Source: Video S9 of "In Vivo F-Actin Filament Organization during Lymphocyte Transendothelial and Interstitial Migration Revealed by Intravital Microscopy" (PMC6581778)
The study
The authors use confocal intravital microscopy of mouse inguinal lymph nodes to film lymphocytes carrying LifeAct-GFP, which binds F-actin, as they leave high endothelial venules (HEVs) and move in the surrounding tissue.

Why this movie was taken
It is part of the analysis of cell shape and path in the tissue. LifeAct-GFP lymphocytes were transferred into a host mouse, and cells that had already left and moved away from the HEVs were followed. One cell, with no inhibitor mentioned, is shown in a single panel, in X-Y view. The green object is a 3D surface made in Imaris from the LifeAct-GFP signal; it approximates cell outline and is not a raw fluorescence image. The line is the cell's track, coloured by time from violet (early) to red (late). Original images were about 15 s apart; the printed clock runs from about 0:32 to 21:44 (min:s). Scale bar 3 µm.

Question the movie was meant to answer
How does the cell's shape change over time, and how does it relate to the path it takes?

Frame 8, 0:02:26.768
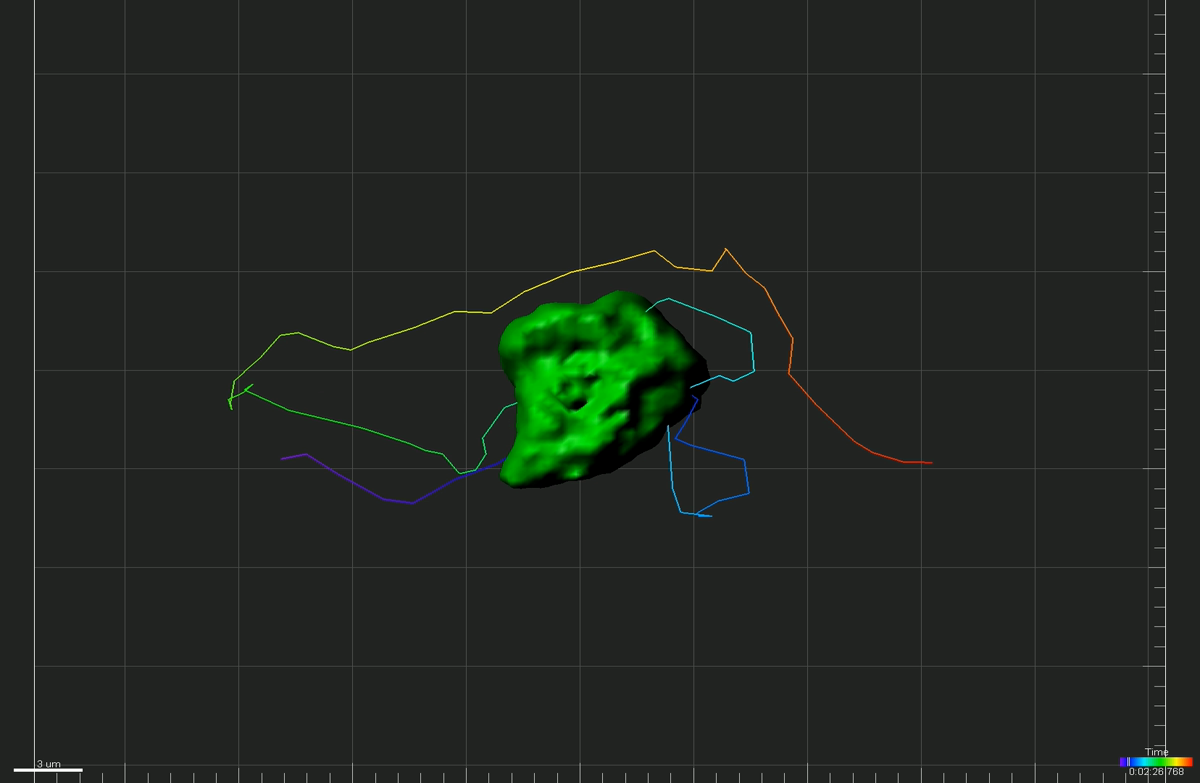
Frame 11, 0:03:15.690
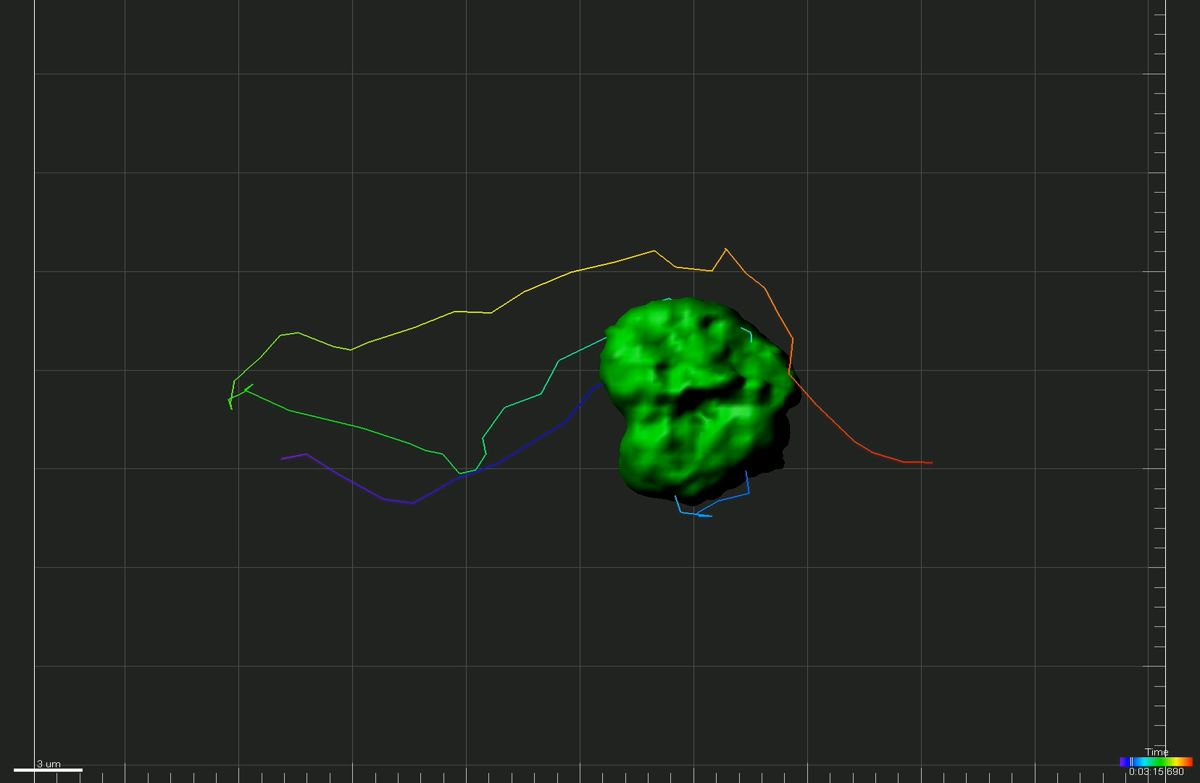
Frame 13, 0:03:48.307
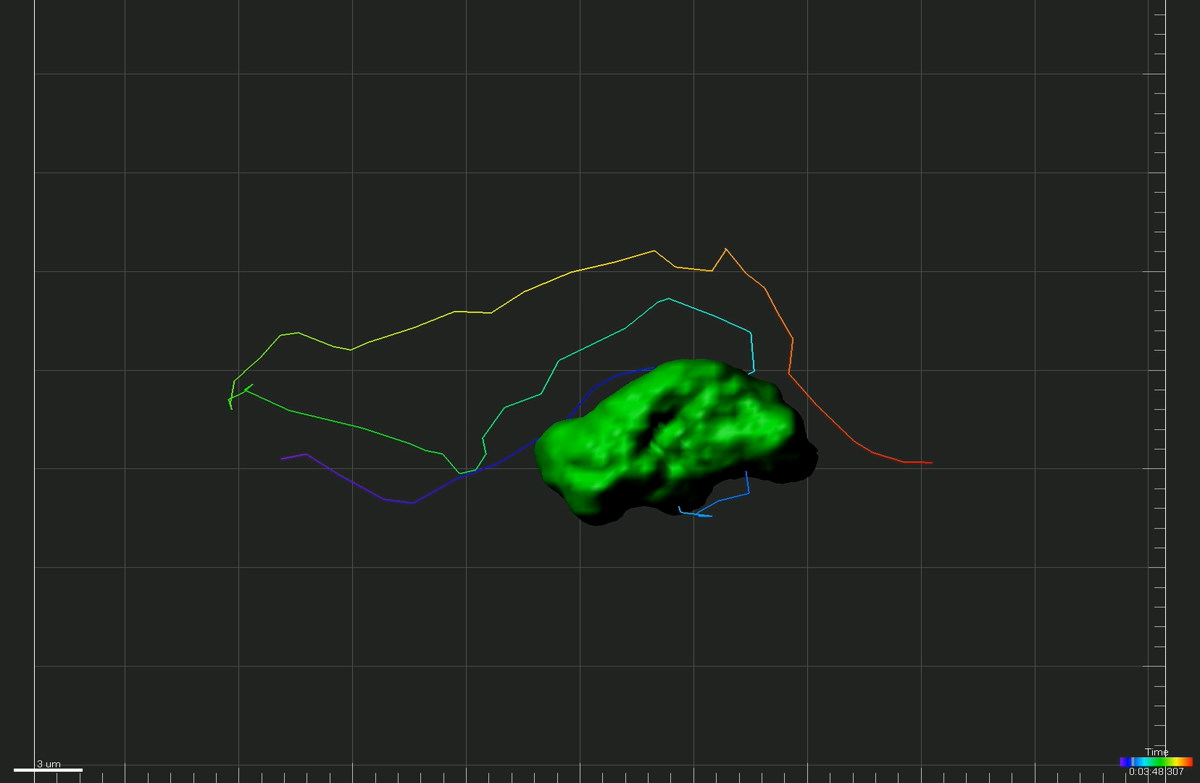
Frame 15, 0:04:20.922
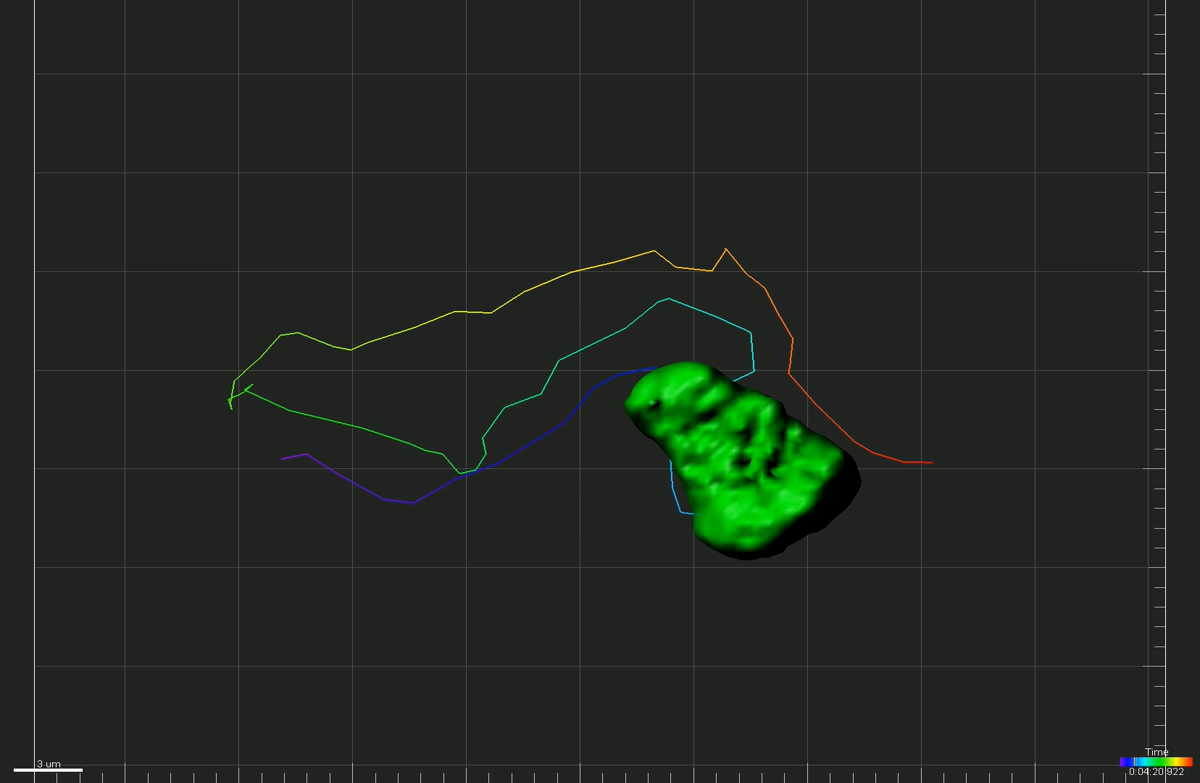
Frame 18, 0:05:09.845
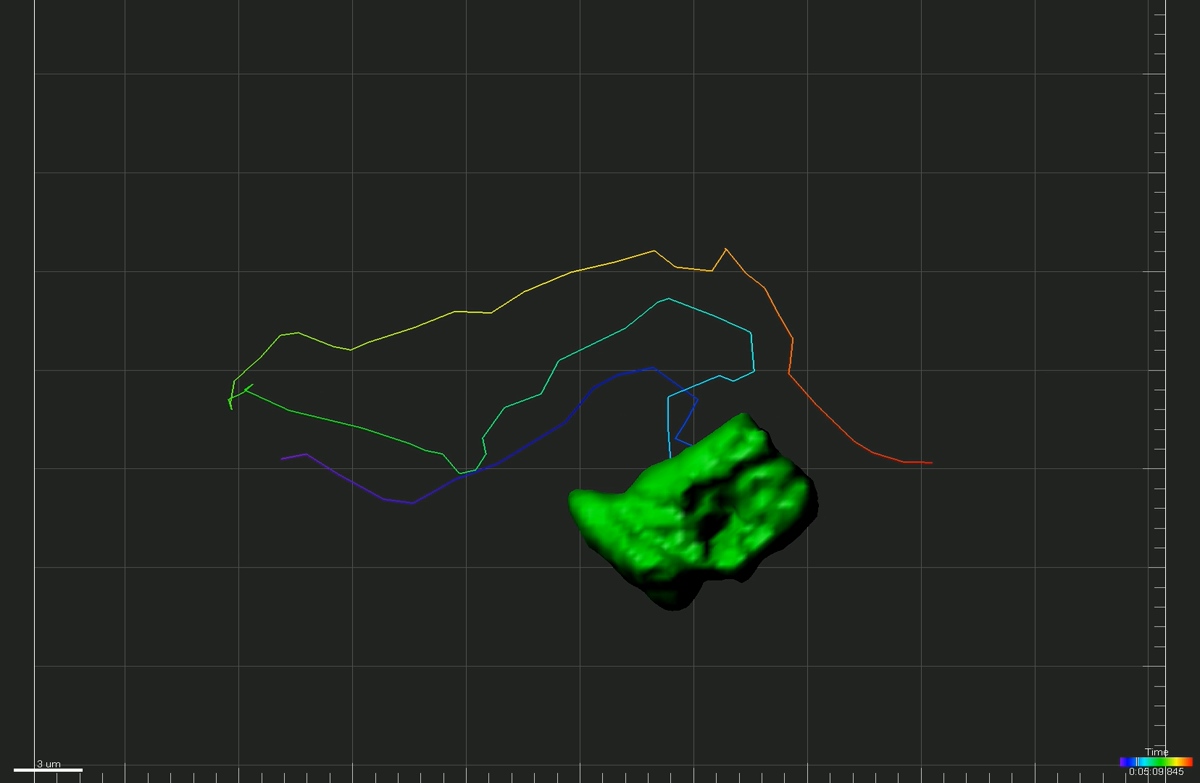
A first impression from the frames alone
The long axis swings steadily in one direction, as if the cell pivots about a near-fixed point. By eye, the long axis turns clockwise in this view by roughly 25 to 35 degrees per 16 s interval across frames 12 to 16. The U-shaped cell at frame 18 roughly fits a continuation, though its axis is ambiguous. Over frames 12 to 14 the centre moves only about 1 µm. The notes read this turn as two ends competing, but that alone does not predict same-direction steps of similar size. Possible causes are a travelling wave of protrusion around the cortex, the cell pivoting over a fibre or neighbour, or tilting in depth. A rotating front would let a stalled cell scan all directions. These angles are rough estimates from contact sheets, and the cell also changes shape, so this is not rigid rotation.

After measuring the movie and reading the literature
Cell swings round a tight U-turn, not pivot
While making one tight U-turn in a mouse lymph node, one lymphocyte's long axis swung clockwise by about 210 degrees in 98 seconds, mostly staying in line with its small looping path, and there is no sign that the cell was stalled or pivoting on a fixed spot.

A lymphocyte crawling through lymph node tissue ended its first run and turned back. The first reader saw its long axis swing one way in regular steps and suggested a pivot, a travelling wave of protrusion, or a scanning motion of a stalled cell.

What speaks against a special process comes first. This is one event in one cell. Shuffling the cell's own axis steps gives a swing as large as the well-defined part about one time in three. Two other coherent swings occur in the same cell. There is no clear repeat in the two independent movies: none in the S11 cell and none of four S8 tracks. Which end was front, and what drove the turn, could not be tested.

The swing itself is real. From frame 12 to 18 the axis turns clockwise at every step, 211° in 98 s. Outline rotation and radial-profile shift agree. The X-Z movie shows little tilt. Fig S4 appears to show the same turn as LifeAct slices.

The meaning is more ordinary. The cell was not stalled: it covered 8.2 µm at about its usual speed, and only frames 12-14 are nearly stationary. Fitted rotation centres scatter, and the area kept covered is no larger than in ordinary stretches. The axis stayed a median 14° from the direction of travel over frames 10-25, or 8° when the centre is weighted to the cell core. Over frames 13-18 axis and path turned -171° and about -135°. Outline was gained at the leading side and lost roughly opposite, as when a tail follows its front.

Limits remain. My earlier claim that axis and path matched up to frame 25 fails with the core centre, because of a near-reversal at frames 18-19. The axis does not predict movement beyond the next step in this window. In frames 10-14 it turned about half a circle while the path direction hardly changed; two competing ends or a rotating front could both explain that, and frame 11 is too round to tell.

The paper says the polarity axis helps predict movement, lags in turns, and that cells often round up. It prints this turn but, in what I read, never plots the angle. Neutrophils are already known to steer their front through U-turns, and T cell work in 3D gels lists a turning motif. What is left as new is a measured axis angle for one lymphocyte U-turn in vivo.

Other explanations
1. Pivot on a fixed point, fibre or neighbour (about 5% for frames 12-18; open for 12-14). For: 1.2 µm net in frames 12-14. Against: fitted rotation centres scatter by several µm and two fall outside the cell; area covered in all of frames 12-18 is 14% of the mean cell area, against 11% and 17% in ordinary 7-frame stretches; speed is near the median. Untested: fibres and neighbours not imaged.
2. Travelling protrusion wave (about 10%). For: lobes drift clockwise in frames 12-18. Against: the gain direction jumps from -113° back to -33° between steps 12 and 13, so it is not a constant-rate wave; a bulge held in place as the cell passes would also drift. Raw volumes needed.
3. Two ends competing (about 60% as the account of frames 11-13; does not by itself give same-sign steps in 14-18).
4. Tilt or rendering artefact (under 5%): checks.
5. Chance ordering of large axis steps (about 15% as the whole account): not excluded for frames 12-20 alone (p about 0.33); axis-path alignment speaks against it.
Items 2, 3 and 5 can overlap with the U-turn account.

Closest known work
PMC8595366 (opened, passages), nearest: states that 'polarized neutrophils often steer their original front to make a U-turn instead of repolarizing'. Same: U-turn by steering. Differs: neutrophils, cited as background; its own tests are reversals in channels.
PMC6581778 (source, opened): same turn in Fig S4; axis-path relation in text; angle not plotted.
PMC9090490 (opened, passages): T cells in 3D matrix; a turning motif; migration along the uropod-centroid axis. Differs: in vitro, uropod marked.
PMC5614560 (opened, passages): HL-60 cells turn less with CK-666. Differs: cell type, no axis angle.
PMC3305346 (opened, passages): Dictyostelium curvature waves and wiggling as a search; nearest to the wave idea.
PMC11658709 (abstract only): rotating Rac1 domains in Dictyostelium.
Left as new: only the measured axis angle for one lymphocyte U-turn in vivo.

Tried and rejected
Tilt in depth. Shadow bias. Rendering artefact. Fixed pivot. Rigid rotation: overlap gain 0.12 in steps 11-17 against 0.04 elsewhere, but final overlap 0.81 is no better than elsewhere. Axis lag behind path: not resolved. Path and axis turning by the same amount over frames 13-25: withdrawn, depends on which centre is used. Alignment as a mere effect of end extension on the centroid: core-weighted centre keeps it, though it is not fully independent of shape. S11 first segmented without shadow and then redone. S8 tracks are coarse at about 24 s per frame.

